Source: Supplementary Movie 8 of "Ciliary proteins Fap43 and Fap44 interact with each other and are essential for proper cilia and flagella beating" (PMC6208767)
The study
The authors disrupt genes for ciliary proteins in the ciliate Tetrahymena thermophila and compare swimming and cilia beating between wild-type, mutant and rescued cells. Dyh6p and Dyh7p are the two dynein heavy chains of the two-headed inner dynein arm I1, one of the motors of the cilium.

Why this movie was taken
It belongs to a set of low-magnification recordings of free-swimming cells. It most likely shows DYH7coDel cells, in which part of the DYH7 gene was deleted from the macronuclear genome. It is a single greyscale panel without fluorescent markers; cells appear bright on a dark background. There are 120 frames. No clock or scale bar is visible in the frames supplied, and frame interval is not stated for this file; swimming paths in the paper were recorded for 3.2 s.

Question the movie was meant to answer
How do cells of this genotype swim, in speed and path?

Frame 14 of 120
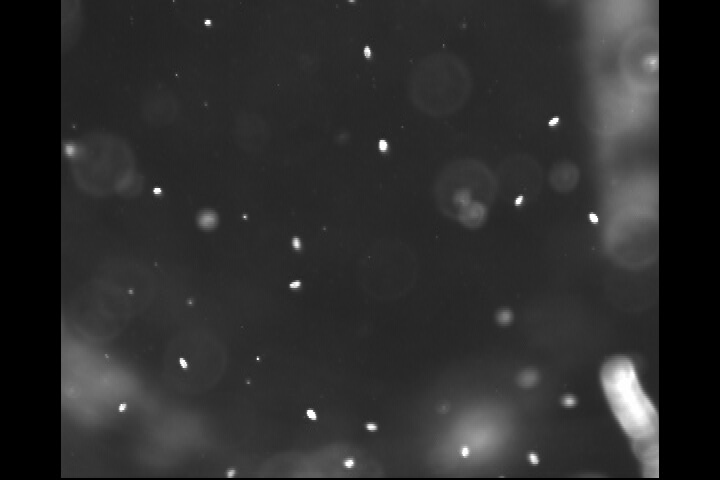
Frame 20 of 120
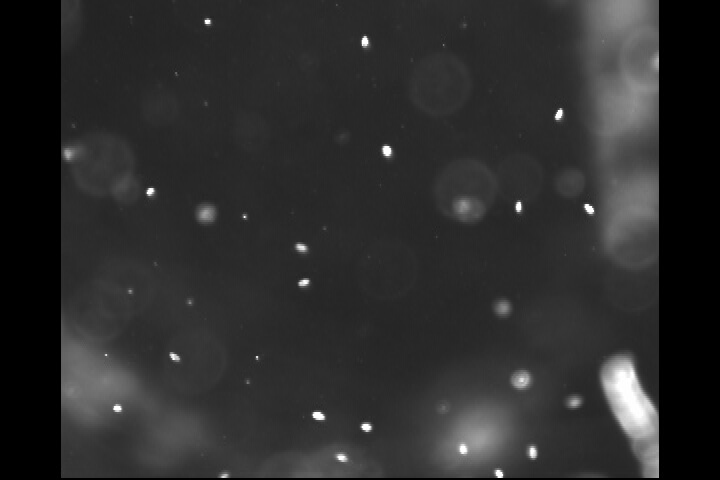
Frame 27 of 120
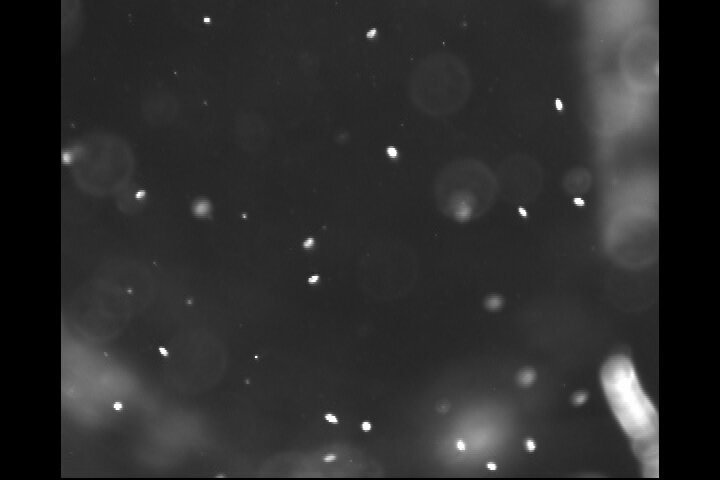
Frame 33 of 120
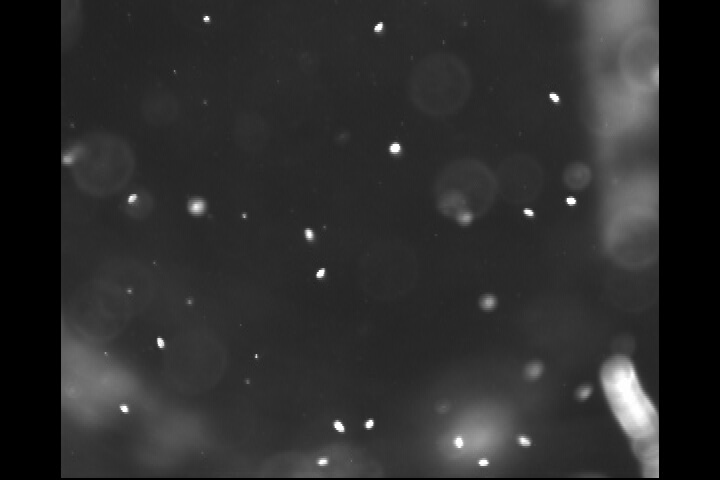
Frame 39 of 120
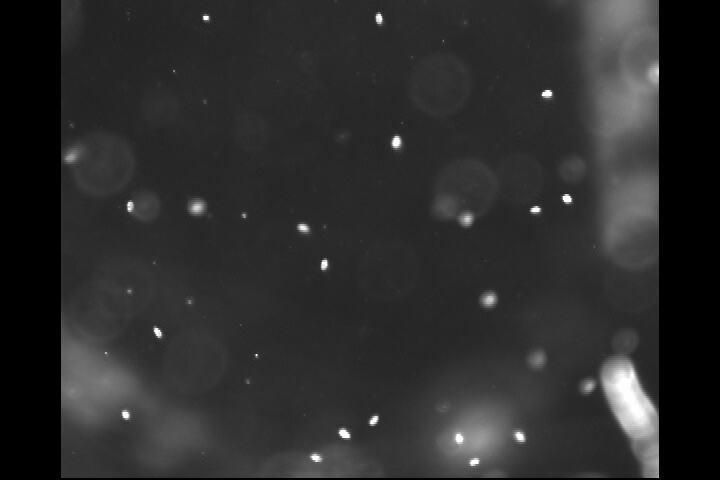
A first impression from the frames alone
Flashes recur at the same point of each cell's own looping track. The notes linked flashes near frames 12, 56 and 101 to a turning flank, but only by comparison with another cell's loop time. Read by eye from the sheets, the flashing cell has its own scalloped track: it moves down, stalls, climbs and shifts sideways, then comes down again. Its stalls at the bottom fall near frames 11, 50-58 and 94-101, where it flashes. The lower-left cell behaves similarly with a shorter cycle: it dims between frames 79 and 82 and again between 106 and 109, each time as it sets off sideways from a slow turning point. Brightness therefore seems locked to path phase in two cells with different periods (about 45 and 27 frames). Inference: the body rolls once per helical turn and shows the light one particular flank, perhaps the oral side. If so, dark-field brightness would report roll phase, which the outline cannot. Cyclic depth change is the main alternative, especially for the lower-left cell, which also blurs.

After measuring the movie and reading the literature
Slow-swimming cells flash once per corkscrew turn
In a dark-field film of slow-swimming Tetrahymena, two cells brighten in step with the turns of their corkscrew paths (one at frames 11, 56 and 101, about doubling each time), and in this film and one other flashes fall near slow points of the path more often than chance, without a matching change in focus; the cause is untested.

A ciliate swims like a corkscrew, and in wild-type Tetrahymena the body rolls as it goes round (PMC8531007). A flat film should therefore show a similar view of the cell each turn. The first reader suspected that flashes in two cells are that view.

What cannot be tested here comes first. Roll and tilt of the body are locked together on a helix, the oral side is invisible, and most in-focus cells are saturated. The film can show when a cell flashes, not which surface or angle makes it.

The timing is real. Cell A, separated from an overlapping neighbour by a two-object fit, about doubles its total light at frames 11, 56 and 101, in 3 of 3 turns; light and path repeat every 45 and 44 frames. Its disc shrinks smoothly with no step at the flashes. The lower-left cell repeats every 26-27 frames and flashes on both sides of its slow point in 3 of 4 turns, not once as first described. Across flashes the image radius is only 3-6% smaller (medians; 12 flashes here, 27 in MOESM23), too little for a focus explanation, and the background is steady.

Other cells agree in part. Near slow points, 9 of 13 have a flash where chance gives 0.29, and 5 of 7 cells are brighter there. MOESM23, probably DYH6coDel, gives 17 of 22 (chance 0.38) and 12 of 14 cells. MOESM18, with faster cells, does not: 8 of 30 (chance 0.23) and 3 of 18 cells. MOESM25 has too few (2 of 8). Flashes occur in those movies too, so nothing here shows an effect of the dynein on scattering, and genotypes are inferred.

Two readings remain. Slow movement in the picture may mean that the cell heads along the viewing axis, so a glint at one tilt fits clustering at slow points and the sudden rise (50%). Yet paired flashes are rare elsewhere (2 of 13 and 7 of 22), cell A flashes off its speed minima, and outlines are only weakly rounder when slow. One bright flank per roll, as first proposed, fits cell A well (35%). Both may act.

The paper reports distances and paths only (Figs 1, 2, 4, S4). Some Fig. S4 paths look beaded, uncommented. Helix-locked roll is known in this species; what is left as new is that its period can be read from plain dark-field brightness, shown in two cells. A marked oral apparatus or a second viewing direction would settle the cause.

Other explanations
1. A bright flank, perhaps the oral side, seen once per roll (the first reader's idea), about 35%. For: A has one main flash per turn at fixed helix phase in 3 of 3 turns, off its speed minima; most slow points are not paired; roll is coupled to the helix in wild-type Tetrahymena (PMC8531007). Against: B is paired in 3 of 4; a flank alone does not require clustering at slow points. The oral side is not visible. Both may act together.
2. Cyclic depth or focus, about 8%. For: B defocuses; flash radius is 3-6% smaller (medians 0.97, 0.94); A's light against detrended radius is -0.32, p=0.08. Against: integrated light doubles with radius change of 10% or less in every measured flash and jumps in one frame. Depth-dependent illumination is not wholly excluded.
3. Overlap, tracking, lamp or codec, about 3%. Against: two-object fit, whole-disc brightening in frames, steady background, asynchronous cells; encounters masked in checks.
4. Ciliary reversal or shape change at the cusp, about 4%. Against: regular recurrence at 45 and 27 frames. Not directly tested.

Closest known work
PMC8531007 (opened) is nearest: 3D bead tracking shows T. thermophila swims on right-handed helices (n=60) with right-handed body roll, two beads in one cell keeping a constant phase difference. Same: helix-locked body rotation in this species. Left as new: the scattered light of unlabelled, slow cells carries the helix period in ordinary dark-field film.
PMC7617974 (opened in passages): Chlamydomonas axial rotation with a periodically shaded eyespot; light received by the eyespot, not light scattered to a camera.
PMC6208767 (source, opened): distances and paths only.
General knowledge, not checked here: dark-field flicker has long been used to read body rotation of swimming cells. Eight searches found no Tetrahymena or I1-dynein report; they cover titles and abstracts of open papers only.

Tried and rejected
Paired flashes as a general rule: rejected after counting (2 of 13 here, 7 of 22 in MOESM23), kept for cell B only. Flashes tied to slow points in all strains: rejected (MOESM18 8 of 30, chance 0.23). Fixed lab heading at the flash: resultant 0.47 (17 flashes) and 0.27 (42), no strong direction, events clustered by cell. B light against aspect ratio: rho -0.19, p=0.38. First speed-rank test (main 0.25 against 0.49, p=0.002; MOESM23 p<0.002; MOESM25 p=0.07; MOESM18 p=0.05) did not mask encounters, and one MOESM23 event near frame 80 was two cells meeting, so checks are relied on. Automatic tracks merged A with its neighbour, so A was refitted; a dip in its fitted radius near frame 29 is from overlap. Thresholds (1.35x local median, 6 frames, speed below 0.6 median) were set by me and not tuned on held-out data.

